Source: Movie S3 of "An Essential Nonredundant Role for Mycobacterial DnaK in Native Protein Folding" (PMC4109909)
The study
The authors examine what the HSP70 chaperone DnaK does in Mycobacterium smegmatis, using depletion strains, protein solubility assays and live imaging of fluorescently tagged DnaK, the chaperone ClpB and model aggregating proteins.

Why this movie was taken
It is part of the work on where DnaK sits in the cell under different conditions. Strain MGM6011 carries DnaK fused to mCitrine (YFP channel, yellow) and an anhydrotetracycline (ATc)-inducible mCerulean fused to ELK16, an aggregation-prone peptide sequence (CFP channel, cyan). Live cells were placed on a growth-medium agarose pad containing ATc to induce mCerulean-ELK16, and kept at 37°C. Left panel: overlay of YFP, CFP and DIC; middle: CFP (mCerulean-ELK16); right: YFP (DnaK-mCitrine). Widefield microscopy, 100× objective; one image every 20 min for 10 h in total (31 frames). Exposures: YFP 250 ms, CFP 500 ms. No scale is given.

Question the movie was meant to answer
When the aggregation-prone protein is expressed, where does it appear in the cell, and does the distribution of DnaK change relative to it over time?

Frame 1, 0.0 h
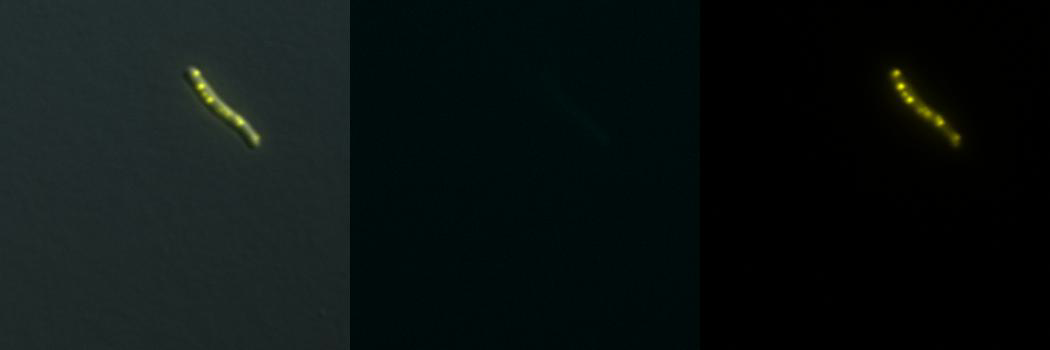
A single *M. smegmatis* rod, possibly already partitioned by a septum that DIC does not resolve, carries the two proteins this experiment compares. DnaK is an ATP-driven HSP70. From work in bacteria generally, J-domain partners deliver unfolded or nascent chains to it, GrpE resets it by nucleotide exchange, and it recruits the disaggregase ClpB to proteins that have already clumped. The challenge is mCerulean-ELK16, whose self-associating peptide should drive the fusion into aggregates once ATc relieves repression. Because mycobacteria elongate from their poles and divide, any aggregate will also have to be inherited by one daughter or another.

At this point the cell has barely begun to make the challenge protein: mCerulean gives only a faint trace along the rod, close to background and without a focus, which could be leaky expression or autofluorescence. DnaK-mCitrine, however, is already concentrated in about half a dozen foci strung along the cell, including near both ends, over a weaker diffuse pool. These foci therefore do not depend on a visible ELK16 aggregate. DnaK is probably gathered on native clients, such as newly made proteins, though clustering encouraged by the tag cannot be excluded. The test is whether DnaK leaves these sites for ELK16 aggregates.

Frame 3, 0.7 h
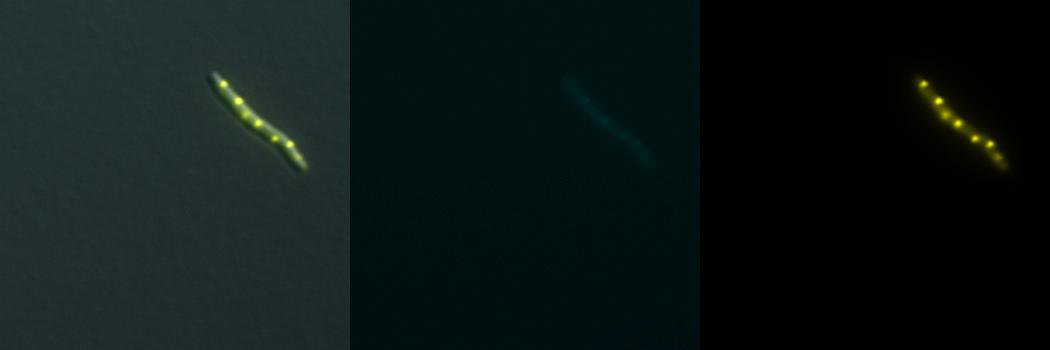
The cell is growing and starting to make the challenge protein, which has not yet formed a clear aggregate but already tends to gather where DnaK sits. The rod lengthens by roughly a quarter in 40 min, so early induction has not arrested growth. Over the same time mCerulean-ELK16 rises from barely visible to a weak signal along the whole rod, about fivefold above background, which fits ATc relieving repression and newly made fusion maturing. Most of it is diffuse, so the protein is probably still largely soluble or in assemblies too small to resolve. At 0.7 h, however, its slight unevenness peaks at six of seven DnaK foci, more than chance placement gives. Equally bright DnaK foci showed no such peaks at 0.0 h, so this is not bleed-through.

DnaK-mCitrine stays in about seven to nine foci, but their spacing and relative brightness differ at each time point. That argues against fixed deposits and fits DnaK complexes that move or exchange clients, although 20-min sampling cannot separate movement from dissolution and re-formation. DnaK shows no redistribution toward ELK16 yet; the first ELK16 enrichment instead appears at sites of a kind DnaK already formed, perhaps because newly made ELK16 becomes one of its clients.

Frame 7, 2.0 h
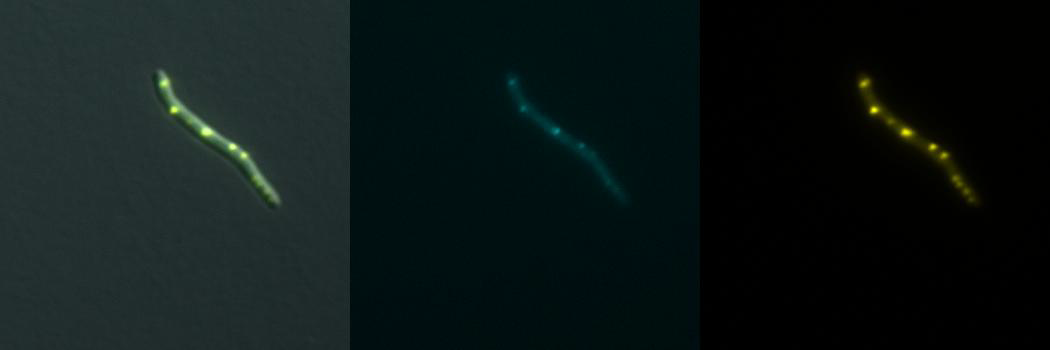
The challenge protein is now aggregating, and its aggregates grow at places where DnaK is already concentrated. Between 1.0 and 1.7 h most mCerulean-ELK16 is still diffuse, but faint enrichments mark most DnaK foci, and nearly all of them by 1.3 to 1.7 h, strengthening step by step relative to DnaK. By 2.0 h about four stand out as small foci, near one pole and along the cell body, so the fusion has probably passed the concentration at which ELK16 self-association builds aggregates.

DnaK-mCitrine first spreads over more numerous, smaller foci (ten to twelve at 1.3 to 1.7 h). By 2.0 h it concentrates in about five bright foci, four of which match the distinct ELK16 foci, while the half with little aggregate keeps only dim DnaK puncta. Equally bright DnaK foci at the start gave no mCerulean signal, so bleed-through is an unlikely explanation. DnaK foci as a population therefore precede ELK16 foci, which favours ELK16 joining or nucleating at DnaK sites. Single foci cannot be followed across 20 min, so DnaK binding to ELK16 assemblies too small to see remains possible.

The cell still lengthens by nearly two-fifths, so early aggregation has not stopped growth.

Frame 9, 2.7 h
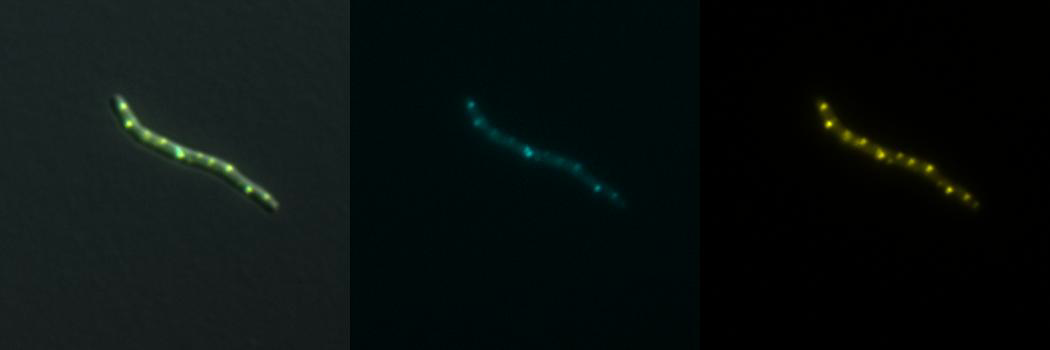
ELK16 aggregation is spreading into the half of the cell that had been nearly clear, and DnaK brightens there too. A distinct mCerulean-ELK16 focus appears in that half by 2.3 h and persists at 2.7 h, joined by a weaker one near the pole. DnaK marks both, where it had only dim puncta at 2.0 h. This supports their association, but chaperone and aggregate brighten within the same 20-min step, so these two sites do not by themselves reveal the order.

Near mid-cell, two separate ELK16 foci lie side by side across the rod at 2.3 h. At 2.7 h they are drawn together into one brighter body that still has two unequal lobes, so contact is clear but fusion is not. DnaK sits mainly on the larger lobe and is no brighter than at smaller aggregates, so its binding does not simply scale with aggregate size; perhaps only the exposed surface is accessible.

DnaK also occupies more than ten foci again, several with only faint ELK16, so much of it probably still serves other clients. The cell lengthens by roughly a tenth, without visible division.

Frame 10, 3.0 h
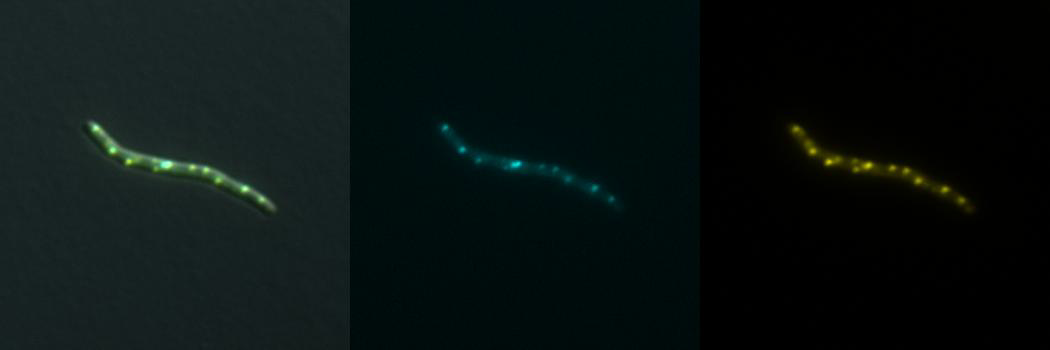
ELK16 is strengthening at the places where DnaK sits, and the largest deposit keeps growing. About eight or nine mCerulean-ELK16 foci are now distinct, and nearly every DnaK focus carries at least some ELK16. The change is more in strength than in number: in the cell body between the mid-cell deposit and the farther pole, DnaK formed foci at 2.7 h with only faint ELK16 on them, and ELK16 foci stand out there now. If those are the same sites, ELK16 is building up on existing DnaK assemblies, as it seemed to do when it first appeared. Foci cannot be followed individually across 20 min, so this remains tentative.

The mid-cell deposit is brighter and elongated along the cell, while DnaK overlaps it mostly toward one side. Smaller foci overlap better, so DnaK probably reaches only part of this mass. DnaK is otherwise more evenly spread among its foci, without draining into the biggest aggregate. The cell lengthens slightly and shows no visible division.

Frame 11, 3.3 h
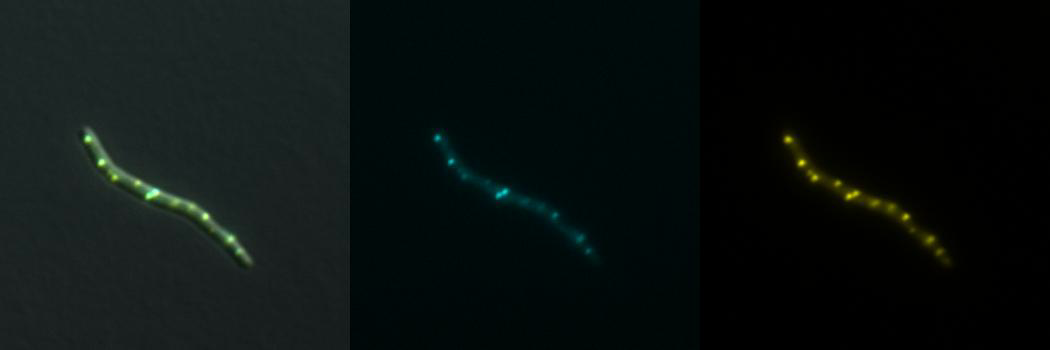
The largest ELK16 deposit is reorganising, and DnaK now follows its shape more closely. Near mid-cell, mCerulean-ELK16 forms a bright two-lobed body set obliquely across the rod. DnaK-mCitrine is elongated along the same axis, although one lobe remains relatively richer in ELK16. DnaK's offset at 3.0 h therefore did not mark a permanently inaccessible mass. The second lobe could be a smaller DnaK-bearing aggregate that has docked there, or the deposit may simply have turned; 20 min is too coarse to tell.

Between this deposit and the farther pole, two sites that held distinct ELK16 foci are now faint and smeared, and DnaK there is blurrier too. Their material may have dispersed or moved out of focus, so the gain reported at 3.0 h was not wholly stable. Foci near both poles persist with DnaK on them. The rod bends and swings on the pad but lengthens only slightly, with no visible division.

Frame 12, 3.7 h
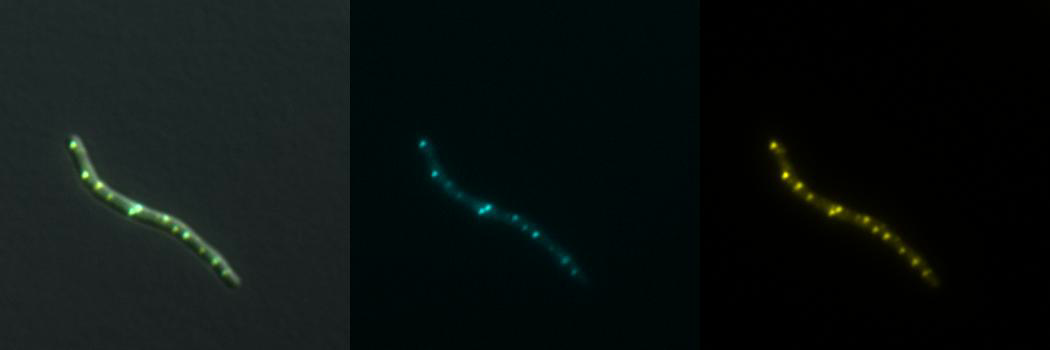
ELK16 again forms compact aggregates in the stretch between the mid-cell deposit and the farther pole, and DnaK sharpens into foci at the same places. The blurring at 3.3 h was therefore not lasting clearance. Those aggregates had probably moved out of focus or shifted during exposure, although dispersal and re-formation within 20 min cannot be excluded.

The mid-cell deposit keeps its two lobes and oblique orientation, with DnaK on both, so this arrangement is steadier than a passing rotation. It is probably a crowded mass that diffuses slowly. The smaller foci differ: a DnaK-rich, ELK16-poor focus that sat close to the deposit is no longer there, and a similar one now lies farther away, toward the nearer pole. That could be the same assembly moving off or a new one forming, but it shows DnaK-rich sites are not simply absorbed into the largest aggregate. The cell lengthens by a few per cent, without visible division.

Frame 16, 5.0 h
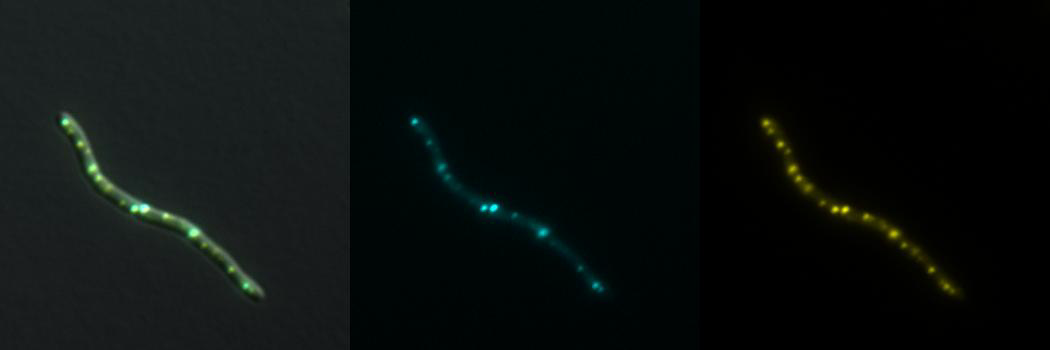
ELK16 is consolidating into fewer, larger deposits while DnaK stays spread over many sites. In the half toward the farther pole, several modest ELK16 foci give way to a bright deposit near that pole by 4.0 h and another in the cell body. At 4.7 h two ELK16 foci lie side by side in the body, and at 5.0 h one larger focus sits there, probably through coalescence, although 20-min sampling misses the contact.

The two-lobed mid-cell deposit does the opposite: its lobes separate into two distinct foci by 4.7 h and remain so. It was therefore more likely two abutting aggregates than the single crowded mass I proposed.

DnaK marks every major deposit, yet holds roughly twenty foci overall, nearly all with at least a faint ELK16 peak. Its brightest foci are on the large deposits, about two to three times brighter than the ELK16-poor ones, while ELK16 differs more steeply. Aggregates therefore attract DnaK without draining the other sites. The cell lengthens by about a fifth without visible division, so growth tolerates this load.

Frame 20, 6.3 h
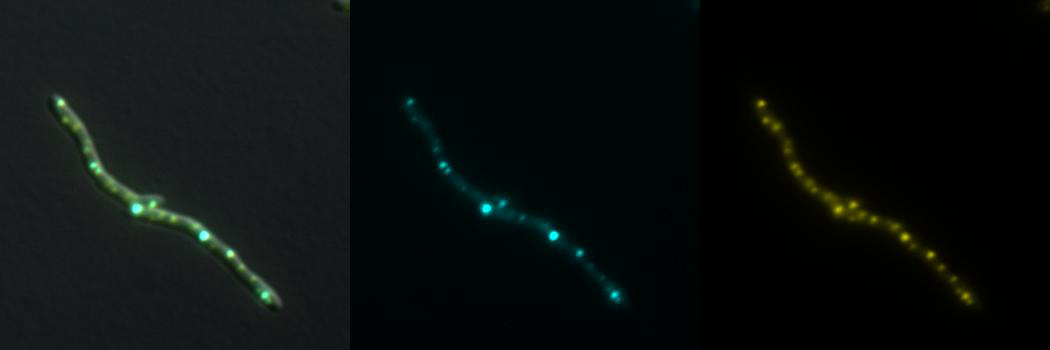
The rod now appears to be two daughter cells whose new poles are growing past one another, each with its own ELK16 aggregate. A small protrusion appears at the mid-cell junction by 5.7 h and becomes a short tip alongside the neighbouring half by 6.3 h. The two aggregates there also exchange order: the brighter ELK16 deposit, formerly nearer the farther pole, ends up on the opposite side, while the smaller, relatively DnaK-rich one lies in or beside the tip. Overlapping poles explain that exchange more simply than a side branch, though the septum itself is not resolved.

My picture of abutting aggregates in one cytoplasm probably needs correcting: a septum may already have separated them, preventing fusion.

ELK16 brightens further at the largest deposits, while DnaK marks them without matching that increase and keeps many dimmer foci, with only faint ELK16, along both daughters. The end-to-end length increases by about an eighth, and the overlap adds further growth, so division and growth tolerate this load.

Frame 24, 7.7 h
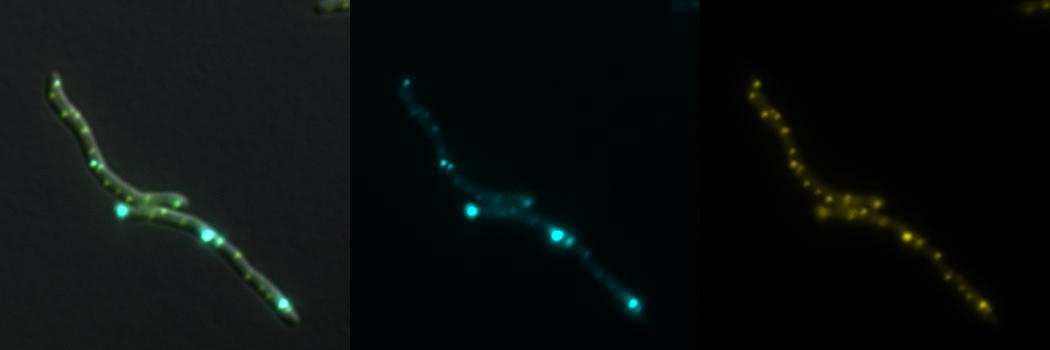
The two daughters are sliding further past each other, and the inherited ELK16 is unequally shared. Both overlapping ends extend, each with an aggregate at or near its tip, which strengthens the case for two new poles over a side branch. The daughter toward the farther pole holds all three large deposits, at its new pole, in its body and near its old pole. Its sister has only smaller foci. The pair still lengthens end to end, by about a seventh, while the overlap widens, so the heavier load has not stopped growth.

DnaK does not follow this load in proportion. At the burdened cell's new pole, DnaK looks dim and diffuse by 7.3 to 7.7 h while ELK16 stays bright. The ELK16 deposit is itself ragged at 7.3 h, so that pole is probably out of focus; loss of accessible sites by compaction is possible but less secure. DnaK stays bright on the body and old-pole deposits. Elsewhere its many dimmer foci nearly all carry faint ELK16.

A smaller ELK16 focus, well separated through 7.3 h, lies beside the body deposit at 7.7 h, having moved toward it by roughly a cell width. Whether the two will merge is not yet shown.

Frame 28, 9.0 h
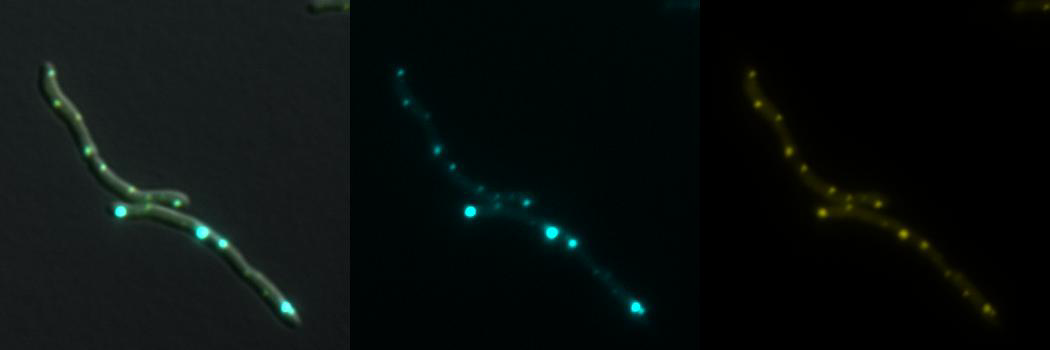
Growth stops during this interval, and DnaK condenses onto fewer sites. The spacing between aggregates at the two overlapping poles stops increasing by about 8.0 h, and the end-to-end length by 8.3 h; neither rises afterwards. Both daughters stop together, so their unequal aggregate load does not explain the arrest. The paper's movie of DnaK-mCitrine without ELK16 shows cells still growing past 10 h, so ELK16 expression itself, the added mCerulean excitation or local conditions on this pad are all possible causes.

DnaK goes from about 26 foci at 7.7 h to about 18 at 9.0 h, and the lightly burdened daughter's many puncta give way to fewer, well-spaced foci over a smoother diffuse pool. The share overlapping ELK16 stays high rather than rising, but the surviving foci hold more ELK16 per DnaK. The dimmest, ELK16-poor sites are thus the ones lost. DnaK may be retained on aggregates, or arrested growth may supply fewer native clients; ELK16 joining existing DnaK sites would also contribute.

A compact DnaK focus again sits on the burdened daughter's new-pole aggregate, as expected if it had been out of focus. The smaller aggregate beside the body deposit brightens and moves away instead of coalescing, probably after absorbing a DnaK-bearing neighbour by 8.3 h.

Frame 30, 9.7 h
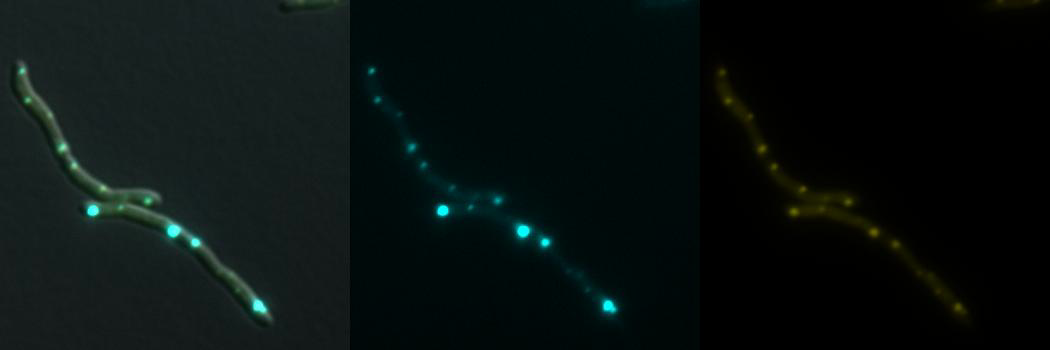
Growth remains stopped in both daughters, as it has since 8.3 h, and the large ELK16 aggregates and their DnaK stay in place. The spacing between the poles and between the main foci hardly changes over 40 min; both cells simply shift together on the pad. The body deposit and its smaller neighbour neither merge nor separate much further. In other bacteria, low metabolic activity makes the cytoplasm glass-like and traps large particles. That could be happening here, although lack of growth alone also removes one source of displacement. Immobility is not complete: one small ELK16 focus near the overlap shifts by about half a cell width and back.

DnaK-mCitrine dims and its foci stand out less from the diffuse pool, while ELK16 stays bright. DnaK-mCitrine also fades, by a similar factor over 10 h, in the paper's movie of cells without ELK16, so bleaching and reduced replenishment are likely and dimming is not evidence that DnaK is releasing aggregates. DnaK still marks every large deposit and most small ones. Neither daughter clears its large aggregates, so bound DnaK does not mean visible disaggregation on this timescale.

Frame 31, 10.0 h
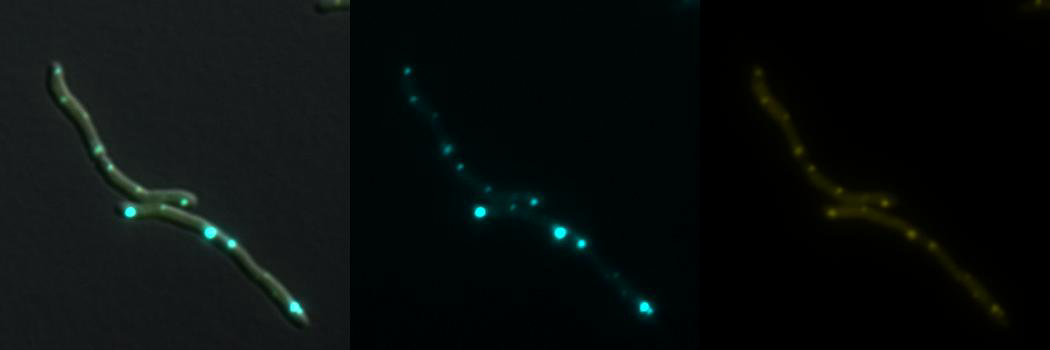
Growth remains halted, and the larger ELK16 aggregates are held in place: both daughters shift together on the pad, with the spacing among their poles and main deposits nearly unchanged. The small ELK16 focus near the overlap in the burdened daughter moves again, by somewhat less than half a cell width, back toward the body deposit. Because it has been shuttling over the same short range since about 8.7 h, this looks like confined, back-and-forth motion with little net displacement. It fits a cytoplasm in which small assemblies still move while large ones are trapped.

DnaK-mCitrine dims a little further yet still marks the large deposits and most smaller ones, so bleaching or lower synthesis remains likelier than release.

Over 10 h, then, DnaK goes from many shifting foci that needed no visible ELK16 to fewer, steadier foci largely shared with it. ELK16 first gathers at DnaK foci before forming distinct aggregates, which favours DnaK sites receiving or seeding it, although DnaK binding to unseen early assemblies is not excluded. Large aggregates persist and are inherited unequally.

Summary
DnaK is an ATP-driven HSP70 that, from other work, binds unfolded or nascent proteins and recruits ClpB to aggregates. In this *M. smegmatis* cell, DnaK-mCitrine already occupies six to nine foci at 0.0 h, when mCerulean-ELK16 is barely detectable. ELK16 rises mainly as a diffuse signal, but from 0.7 h its faint enrichments fall on most DnaK foci, and by 2.0 h the strongest become distinct aggregates. By 2.7 to 3.7 h aggregates lie along most of the cell, and from 4.0 h ELK16 concentrates in fewer, larger deposits, probably by coalescence and continued addition. DnaK meanwhile keeps about twenty or more foci, most with only faint ELK16. The rod keeps elongating, and from 5.7 h two apparent daughters grow past each other; one holds all three largest deposits. Growth of both stops between about 8.0 and 8.3 h. DnaK foci then become fewer and dimmer. The large aggregates are never visibly cleared, so associated DnaK does not imply their disaggregation within 10 h.

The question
The movie answers partly. It shows clearly that ELK16 forms several discrete foci along the cell and near the poles, some growing into large deposits (2.0, 2.7, 3.7 and 7.7 h). DnaK's distribution does change relative to it: many shifting foci without visible ELK16 (0.0 h) become foci that carry it, faintly from 0.7 h and distinctly from 2.0 h, and finally fewer, steadier shared foci (9.0 to 10.0 h). The early order favours ELK16 gathering at DnaK sites over DnaK moving to finished aggregates. It is not proof, because single foci cannot be followed at 20-min intervals and early ELK16 assemblies may be too small to see. Large deposits hold the brightest DnaK foci, but less than in proportion to their ELK16. The movie follows one cell's lineage and has no uninduced control; in the paper's movie of DnaK-mCitrine without ELK16, DnaK also forms foci.

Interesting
First, the largest aggregates end up in one daughter (7.7 to 10.0 h), yet both daughters stop growing together. Unequal inheritance could spare one lineage damage, or be chance; no growth benefit is visible here. Tracking many lineages by pole age and growth rate, with an uninduced control given the same light, would test it and the cause of the arrest.

Second, DnaK does not increase in proportion to ELK16 at large deposits. Compaction may leave few accessible sites, or DnaK may be limiting. I am fairly confident of the mismatch, less so of the cause, because DnaK dims over time and the largest ELK16 deposits are saturated from about 5.7 h, which hides their true growth. Photobleaching recovery on small and large aggregates, with DnaK levels varied, would help separate these.

Third, the dimmer, ELK16-poor DnaK foci become scarce as growth stops (about 26 foci at 7.7 h, 18 at 9.0 h), as expected if they hold newly made clients. This is tentative: DnaK-mCitrine also fades by a similar factor over 10 h in cells without ELK16 that keep growing, so bleaching may hide dim foci, and retention on aggregates also fits. Blocking translation in cells without ELK16, with bleaching and starvation controls, should dissolve the foci if nascent proteins sustain them.

